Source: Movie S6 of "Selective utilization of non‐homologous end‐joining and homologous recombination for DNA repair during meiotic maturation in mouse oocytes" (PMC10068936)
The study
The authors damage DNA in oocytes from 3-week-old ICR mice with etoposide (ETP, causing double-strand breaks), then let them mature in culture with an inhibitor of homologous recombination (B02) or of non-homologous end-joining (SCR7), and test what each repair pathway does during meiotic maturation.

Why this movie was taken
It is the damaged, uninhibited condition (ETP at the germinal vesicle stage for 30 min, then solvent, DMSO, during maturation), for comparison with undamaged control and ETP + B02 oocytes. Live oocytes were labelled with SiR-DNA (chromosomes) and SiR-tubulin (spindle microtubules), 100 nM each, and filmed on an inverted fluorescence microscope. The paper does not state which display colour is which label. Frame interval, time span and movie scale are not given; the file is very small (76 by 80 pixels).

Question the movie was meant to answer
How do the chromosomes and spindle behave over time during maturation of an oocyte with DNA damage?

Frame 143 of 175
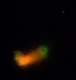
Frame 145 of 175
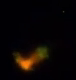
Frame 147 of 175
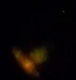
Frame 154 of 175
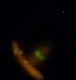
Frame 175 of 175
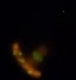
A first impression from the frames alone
A small patch lies at the far end of the polar-body tubulin, away from both chromosome sets, and a distinct focus is later seen near there. Seen: a very dim spot at the base of the folded tubulin wedge (145), a clearer patch at the free end of the tubulin band (147), a dull tip there from 154 to 165, and a sharp chromatin-like focus just inside that end at 170 and 175. Both homologue sets are elsewhere when the patch first shows. Inference: this could be a chromosome or acentric fragment left in the midzone during anaphase and carried out when the midzone folded, which is the kind of error unrepaired breaks would produce. It could equally be a chromosome that slid along the crescent, or a tubulin tip seen at its edge. The control also ends with scattered polar-body chromatin, so scattering alone is not a damage sign; the early position, far from both sets, is the informative part. Continuity between the patch and the late focus is not established.

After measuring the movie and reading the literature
Stray polar-body speck also appears without DNA damage
A faint speck that probably contains DNA appears at the far end of the discarded polar body's microtubules in the one damaged egg cell filmed, but a similar speck appears at the same stage in the one undamaged egg cell, so it cannot be read as a sign of broken chromosomes.

The decisive tests, separate-channel stacks and centromere or damage markers in many oocytes, cannot be run here. What follows rests on one etoposide oocyte and one control.

When the etoposide oocyte divides, the anaphase spindle bends and its outer half becomes the polar body. At frame 145 a dim spot shows at the bottom of the fold; at 147 it is a separate patch at the free end of the polar-body tubulin, away in projection from both chromosome sets. Its green-to-red ratio is 0.66, against at most 0.54 for equally dim bare tubulin and 0.77-0.78 for clear chromatin. The published 12 h still shows a discrete, mainly green body there, green being SiR-DNA. So the observation is real, probably with DNA-channel signal.

The late focus is real too. It rises in place between 164 and 168, 7-9 pixels inside a tip that persists. A faint ridge also drifts inward between 149 and 162, so whether the two are one body is open.

The step to DNA damage is not supported. The undamaged control bends in the same way. A dot splits from its polar-body plate at 161, with a clear gap, and the tubulin tail then has a dull tip of ratio 0.66 at 162. Its published 12 h still also has a green tip. The reader took the early, far position as the informative part, yet 2 of 2 scoreable oocytes show it.

Three measurements go against treating the two as identical. The etoposide patch appears 13.6 pixels from the nearest plate edge, the control dot about 5 from the former rim. The control tip at 164-166 cannot be told from bare tubulin, while the etoposide tip can. And the paper counts DNA fragments after etoposide but almost none in controls (Figs 1I, 4B). A damage-born fragment therefore stays possible, about 20%.

The best reading, by inference, is ordinary polar-body chromatin left at the fold (45%). A midbody with channel overlap is the main rival (27%), since the midbody forms here. No chromosome-bright body is seen in the midzone at 139 or 141, but the test is blind at 135 and 137.

The source paper prints this body in Figure 5A without remark and plots lagging chromosomes. The nearest other paper, PMC10654508, describes the meiotic midbody at this site without a DNA body in the passages read. The two B02 movies could not be scored. Interest as a damage sign is low.

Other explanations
(1) Midbody or tubulin end with channel overlap, about 27%. For: the tip lies at the fold where the midbody forms in both oocytes; both SiR dyes share a far-red fluorophore (established knowledge) and no filter scheme is given. Against: the 12 h still is mainly green; no DNA at the midbody is reported in passages read. (2) Lagging chromosome or acentric fragment from ETP damage, about 20%. For: the paper plots no or almost no DNA fragments in controls but about 0.5 per ETP oocyte at MI (Fig 1I) and about 1.5 at MII (Fig 4B), and more anaphase lagging (Fig 5B,C); the ETP patch starts farther from the plate than the control dot. Against: a similar body in 1 of 1 undamaged control; nothing seen in the midzone at 139 and 141. (3) Compression or display artefact, about 8%; against it, the separately rendered figure shows the body. The needed tests, separate-channel stacks and centromere/gamma-H2AX staining in many oocytes, cannot be run here.

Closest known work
PMC10068936 (source, opened): prints the same body in Fig 5A and counts lagging chromosomes; what is left is only the remark that a similar tip body exists in its own control. PMC10654508 (opened, passages): mouse oocyte meiotic midbody with asymmetric tubulin ends at the same site and stage, SiR-tubulin; no DNA body in passages read. PMC11754672 (opened, passages): fragments of 1 square micrometre or less after HR inhibition, relative to the metaphase plate, not the polar body. PMC5665484 (opened, passages): etoposide and checkpoint arrest in mouse oocytes; no polar-body bodies in passages read. PMC4659839, PMC3179692: openings only.

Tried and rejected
Bare-tubulin colour alone: rejected for the ETP patch at 147 (0.66 against 99th percentile 0.54) but not for the control tip at 164-166. A first pole-end test gave G/R 0.41-1.00 because it took very dim pixels; replaced by luma-matched baselines. Frame blending: a two-frame fit leaves 21-34% residual at 145, 147 and control 161, so it does not explain them. Tip and late focus as one body: not established. Midzone body: none at 139 and 141; test blind at 135 and 137, weak at 143. ETP patch traced to the plate: failed, 13.6 px gap. B02 movies: too scattered. Searches found no report of this body.

